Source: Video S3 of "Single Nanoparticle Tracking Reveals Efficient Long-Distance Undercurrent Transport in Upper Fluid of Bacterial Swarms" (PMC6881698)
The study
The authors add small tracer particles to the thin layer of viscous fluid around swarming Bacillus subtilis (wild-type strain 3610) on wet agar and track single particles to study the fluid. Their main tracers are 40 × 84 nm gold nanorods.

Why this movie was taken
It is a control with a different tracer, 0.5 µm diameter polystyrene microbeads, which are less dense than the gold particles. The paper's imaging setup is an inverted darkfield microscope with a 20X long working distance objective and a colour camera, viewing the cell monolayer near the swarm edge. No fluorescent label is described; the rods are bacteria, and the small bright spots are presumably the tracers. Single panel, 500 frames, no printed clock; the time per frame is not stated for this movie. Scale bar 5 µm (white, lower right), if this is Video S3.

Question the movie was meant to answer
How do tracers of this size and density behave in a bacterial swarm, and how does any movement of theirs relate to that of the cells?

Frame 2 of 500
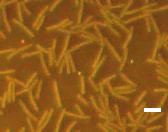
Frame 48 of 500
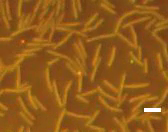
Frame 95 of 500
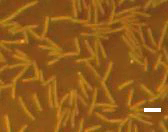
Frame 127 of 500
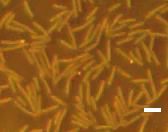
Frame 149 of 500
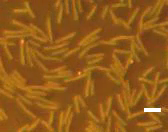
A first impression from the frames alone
Rods repeatedly stop with a pole at a bead, perhaps more often than at arbitrary points. In the sampled frames a rod lies with one pole at or very near the central bead at frames 2, 15, 43, 48, 58, 86 and 95, then again near 172, 257, 400, 428 and 442. A rod also stays at the left bead around frames 86-127. The notes treat these as separate chance contacts. If beads sat in the air surface well above the cells, no pole docking would be expected. Inference: enrichment would mean beads and cells share a height, with the bead acting as a post, or that a meniscus around the bead catches rods. This could discriminate between the two bead-height explanations the notes leave open. Contact in projection and selective noticing are real concerns.

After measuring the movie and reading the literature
Bacteria pause beside beads, but pause elsewhere too
Swarming bacteria do sometimes rest with one end touching one of three beads, but rods stop just as often and as long at empty spots in the same movie, so this movie does not show that beads catch them.

The test that the proposed mechanism most needs, tracking cells and measuring deflection at a bead, was not run; only three beads in one movie could be scored. Within that limit the movie does not show that beads catch rods.

Contacts are real in projection. A rod end sits at the central bead in most viewed frames from 2 to 95 and at the later frames listed, and one ends at the left bead in frames 80-127.

I compared the beads with virtual points in the same movie. My first strict test missed the visible left-bead stay, because a second rod lay opposite. A revised test finds it in 91% of frames 80-124, and the central-bead stay in 83% of frames 43-94. With that test a pole is in contact for 53% of frames at the left bead, 34% at the central and 36% at the right; 234 virtual points have a median of 38% and a 5-95% range of 25-50%. One of three beads is high, and it is not the one the finding centred on. Together p=0.18. The central bead falls to the 3rd percentile after frame 111. The longest contacts (49, 25 and 21 frames) are inside the virtual range.

Rods also stop where there is no bead. On a looser test 60% of virtual points have a dwell of at least 20 frames, up to 92, and the rod at the longest is plainly stationary.

One result speaks against this reading. Contacts of 8 frames or more number 27 at the three beads against about 18 expected (p=0.010-0.015 at the main threshold, 0.001-0.044 at others). The bead's own light lengthens apparent contacts: painting it on virtual points raises the expectation to 19.6 and p to 0.053, and total contact becomes ordinary at p=0.40. The excess is absent at the central bead and at contacts of 30 frames or more. A weak brief holding effect is therefore not excluded. An earlier looser test also put the right bead above nearly all virtual points, but in frames 20-140 that is largely a rod lying beside it.

Rods lying across a bead are not clearly rarer than elsewhere (p=0.20), and rods overlap the central and right beads. That fits beads above the cells but does not prove it. The gold-sphere movie, scored with the earlier test, is high at one of four particles.

The paper states that the beads float at the surface but gives no contact or bead-height measurement in the text and figures examined. Pausing at fixed obstacles is known in E. coli. Nothing new is established here.

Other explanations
1. Bead as a post or meniscus trap (about 15%). For: borderline excess of contacts of 8 frames or more; L contact at the 98th percentile. Against: 2 of 3 beads have ordinary contact time, C does not repeat, long contacts are not in excess, rods across the site are not clearly fewer (p=0.20). Needs cell tracking and deflection, not run; three beads give low power.
2. Local film or agar features that stop rods with or without a bead (about 10%). For: bead-free stop sites such as (81,53) and persistent rods at (26,26). Against: film height was not measured.
3. Imaging artefact (about 5% as the whole cause). Bead glow does lengthen apparent contacts: it accounts for about 2 of the roughly 9 excess contacts of 8 frames or more. The rods themselves are plainly visible. Compression was not simulated.

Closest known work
Nearest: PMC6739365 (opened): E. coli near a surface with fixed micro-obstacles; head-on tumble-collisions slow cells and hold them for relatively long times, other encounters scatter forward. Same: a cell may pause at a fixed particle. Differs: single swimmers on glass and many tracked encounters. Nothing is left as new, because no excess at beads is established here.
PMC6881698 (source; passages, supplement text, Figures 1 and S1): same movie; bead height stated, no contact analysis.
PMC4613199 (opened): submicron beads at the upper surface of a B. subtilis swarm; no cell-bead contact.
PMC9200279 (opened): swarm cells trapped by immotile cells; stopping without a bead, but in aggregates.

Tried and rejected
First ring test at 365 points: contact C 62nd, L 28th, R 99th percentile; it counts rods passing beside the site. Threshold sweep of pole-to-straddle ratio: C 91-96th percentile raw and 81-90th matched, L 6-14th raw, R 99-100th. First strict test: C 69th, L 36th, R 87th percentile, three-bead p=0.26; R and C at the 2nd and 4th percentile for rods across, L at the 95th. This test was superseded because it missed the visible L stay. Its splicing control (16%, 44%, 87% of points flagged after one, two or three added C contacts) applies to that test only; sensitivity of the revised test rests on detecting the L and C stays. Local persistence of the image is ordinary at all beads (33rd-86th percentile). Rings 13 px away: looser contact L 0.43 against 0.21-0.54, C 0.41 against 0.26-0.48, R 0.60 against 0.17-0.49. Bead shifts of 0.3-0.6 px are mixed with overlapping rods, so pushing could not be judged. The first mmc5 run failed on its threshold and was redone; high straddling there (98-99th percentile at 4 of 4 particles) is confounded by dense cells and possibly particle glow.

